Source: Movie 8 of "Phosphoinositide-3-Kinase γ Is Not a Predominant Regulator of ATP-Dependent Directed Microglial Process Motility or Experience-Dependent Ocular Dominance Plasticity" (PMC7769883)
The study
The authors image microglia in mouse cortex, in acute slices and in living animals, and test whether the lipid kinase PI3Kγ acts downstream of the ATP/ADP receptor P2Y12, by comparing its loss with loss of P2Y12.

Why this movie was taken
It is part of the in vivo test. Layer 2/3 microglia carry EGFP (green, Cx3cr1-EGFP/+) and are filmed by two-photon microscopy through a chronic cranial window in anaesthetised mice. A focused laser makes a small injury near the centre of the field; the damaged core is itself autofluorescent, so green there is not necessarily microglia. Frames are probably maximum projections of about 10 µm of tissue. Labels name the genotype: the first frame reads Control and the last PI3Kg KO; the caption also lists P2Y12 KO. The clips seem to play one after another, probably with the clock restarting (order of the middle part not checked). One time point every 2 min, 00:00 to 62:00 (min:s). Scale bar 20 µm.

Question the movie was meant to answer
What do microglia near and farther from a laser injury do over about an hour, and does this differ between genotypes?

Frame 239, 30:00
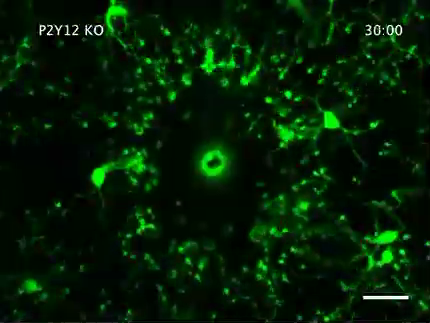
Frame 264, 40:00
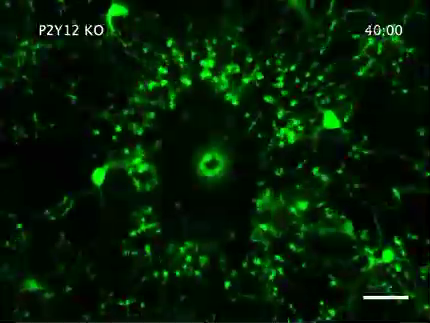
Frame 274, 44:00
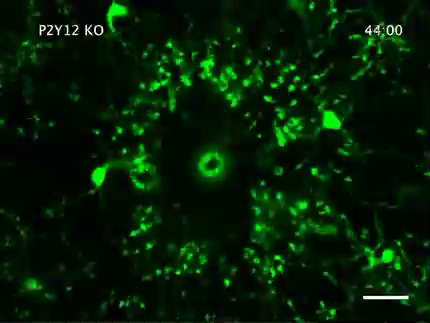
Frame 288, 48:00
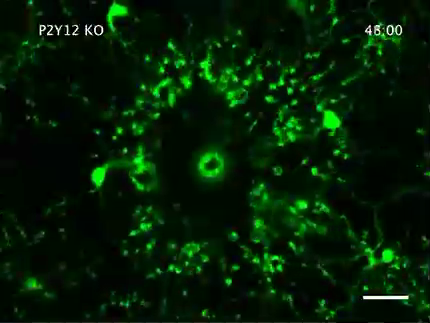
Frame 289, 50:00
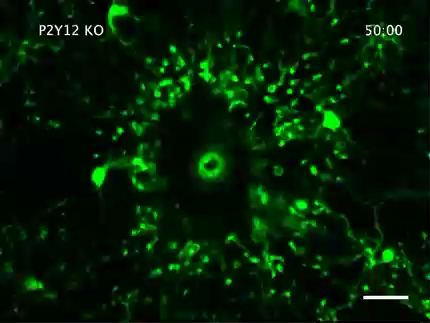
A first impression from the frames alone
P2Y12-null processes converge and stay motile but stop at a stand-off distance, leaving an empty inner zone. Seen: from 30:00 to 62:00 bulbous, often radially elongated endings crowd a ring around the wound. They split, curl and swell, yet the space inside about 20 µm stays almost empty. Established: P2Y12 loss is known to impair chemotaxis to injury, so weak arrival is expected. A crowded ring with a fairly sharp inner border is less expected than simple scattered non-response. Inference: a second cue may polarise cells at long range but not sustain extension, or P2Y12 may be needed to cross a zone that is altered or repellent near the wound.

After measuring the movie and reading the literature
Slow inward ring of P2Y12-null microglia already reported
In one mouse lacking the P2Y12 receptor, microglial processes crowd into a ring around a laser wound whose inner edge creeps inward in 10 of 12 directions late in the hour, while many single tips sit nearly still, and the paper itself already describes the pause and the slow late convergence.

What could not be tested comes first. There is one P2Y12-null wound filmed in vivo, for 62 minutes, as a thin projection. Whether the stop radius differs between wounds, whether processes cross later, and what cue or boundary is involved cannot be settled here. One test also went against my reading: single bright endings mostly hold still.

The ring is real. It surrounds the wound, is denser than in the other genotypes, has broader endings, and leaves the 14-20 µm annulus nearly empty. The claim that processes stop at a stand-off distance does not hold for the ring as a whole. Its inner edge sits at 39-40 µm for the first 8 minutes, then moves to 31 µm at 32 minutes, 27 at 40 and 22.6 at 62. Over 40-62 minutes the edge moves inward in 10 of 12 sectors and outward in none, and the same count holds at a stricter coverage level. Its final radius ranges from 14 to 30 µm around the wound, so there is no single line.

Against steady travel: over the last 14 minutes only 6-7 of 12 sectors advance, the sparsest leading edge is flat near 21 µm, and of tracked spots only 13 of 31 at 30-45 µm and 0 of 6 at 18-30 µm moved in. The tracker favours static spots, but a local halt remains possible. The edge may advance partly by new endings appearing further in.

The empty zone is not made by the mutation: all three clips start with one of about 35-40 µm, and control and PI3Kγ KO fill it faster. A control slice in Fig 1 also passes through a ring stage at 15 minutes. Part of the border's sharpness follows the video's 8-pixel grid, though Fig 6B shows the dark zone independently of the video. In slices, 0 of 2 P2Y12-deficient clips form an advancing ring, and Fig 5 shows convergence blocked there.

The paper already has the finding. In six P2Y12 KO mice convergence is near zero at 30 minutes, not statistically different from control at 62 (p = 0.055), and late inward velocity is higher. Its Discussion describes this movie: processes come to about 40 µm, appear to pause, and slowly converge with wider tips, and it proposes a non-purinergic second cue. Nearest other paper opened, Sipe 2016, reports a reduced response without a ring in the passages read.

I put slow, delayed convergence at about 75% and a true local halt at about 15%. What is left as new is only the edge-radius measurement in one wound.

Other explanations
(1) A real halt at the edge of an altered or repellent zone, lasting through part of the hour. For: flat 8% edge over 48-62 min, 0 of 6 inner spots moving in, 5-6 of 12 sectors not advancing late. Against: stop radius varies 14-30 µm by sector, and the edge had already crossed 16 µm of the zone; pooled convergence at 62 min is not statistically different from control (p = 0.055). About 15%. (2) Compression makes the zone emptier and the border sharper. For: border on the 8-px grid, one stretch static. Against: Fig 6B, not from the video, shows the dark zone at 30 min. Contributes to sharpness; as main cause about 3%. (3) Processes reach the core outside the 10 µm projection. Not testable here; about 5%. (4) Weaker or different wound in this clip. The core fades; dose cannot be checked, but 6 pooled mice show the delay; about 2%.

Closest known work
PMC7769883 (source, opened): same wound, ring, pause, broad tips, second-cue idea; it places the pause at about 40 µm and reports eventual convergence. Left as new: only the edge-radius time course and sector counts from one wound. PMC4786684 (Sipe 2016, opened): nearest other paper opened; reduced laser response in P2Y12 KO in vivo, delayed with clopidogrel; no ring or stop radius in the passages read. PMC5783715 (Madry 2018, opened): shrinking 'clear area' around laser damage with P2Y12 block; slices, no in vivo KO ring in the passages read. Haynes 2006 and Uderhardt 2019: not opened, known only as cited by the source (delayed convergence at 1-2 h; two-step macrophage response).

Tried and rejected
Single stop radius for the ring: not supported; edge moves and differs by sector. Lesion drift as cause of the advance: rejected, slope persists with fixed centres (-0.24 to -0.29 µm/min at 15%). Empty zone as unique to P2Y12 KO: rejected at time 0 (3 of 3 clips). My earlier wording 'all four quadrants move in late' was narrowed to 10 of 12 sectors after the finer test. First front script failed in one sector and was caught by stray near-wound spots; replaced. Slice check: the occupancy measure does pick up inward filling in slice controls. Tests needed but not possible: longer imaging, other KO wounds, depth stacks, ATP or membrane-damage imaging. Splitting, curling and swelling of single endings was not scored.

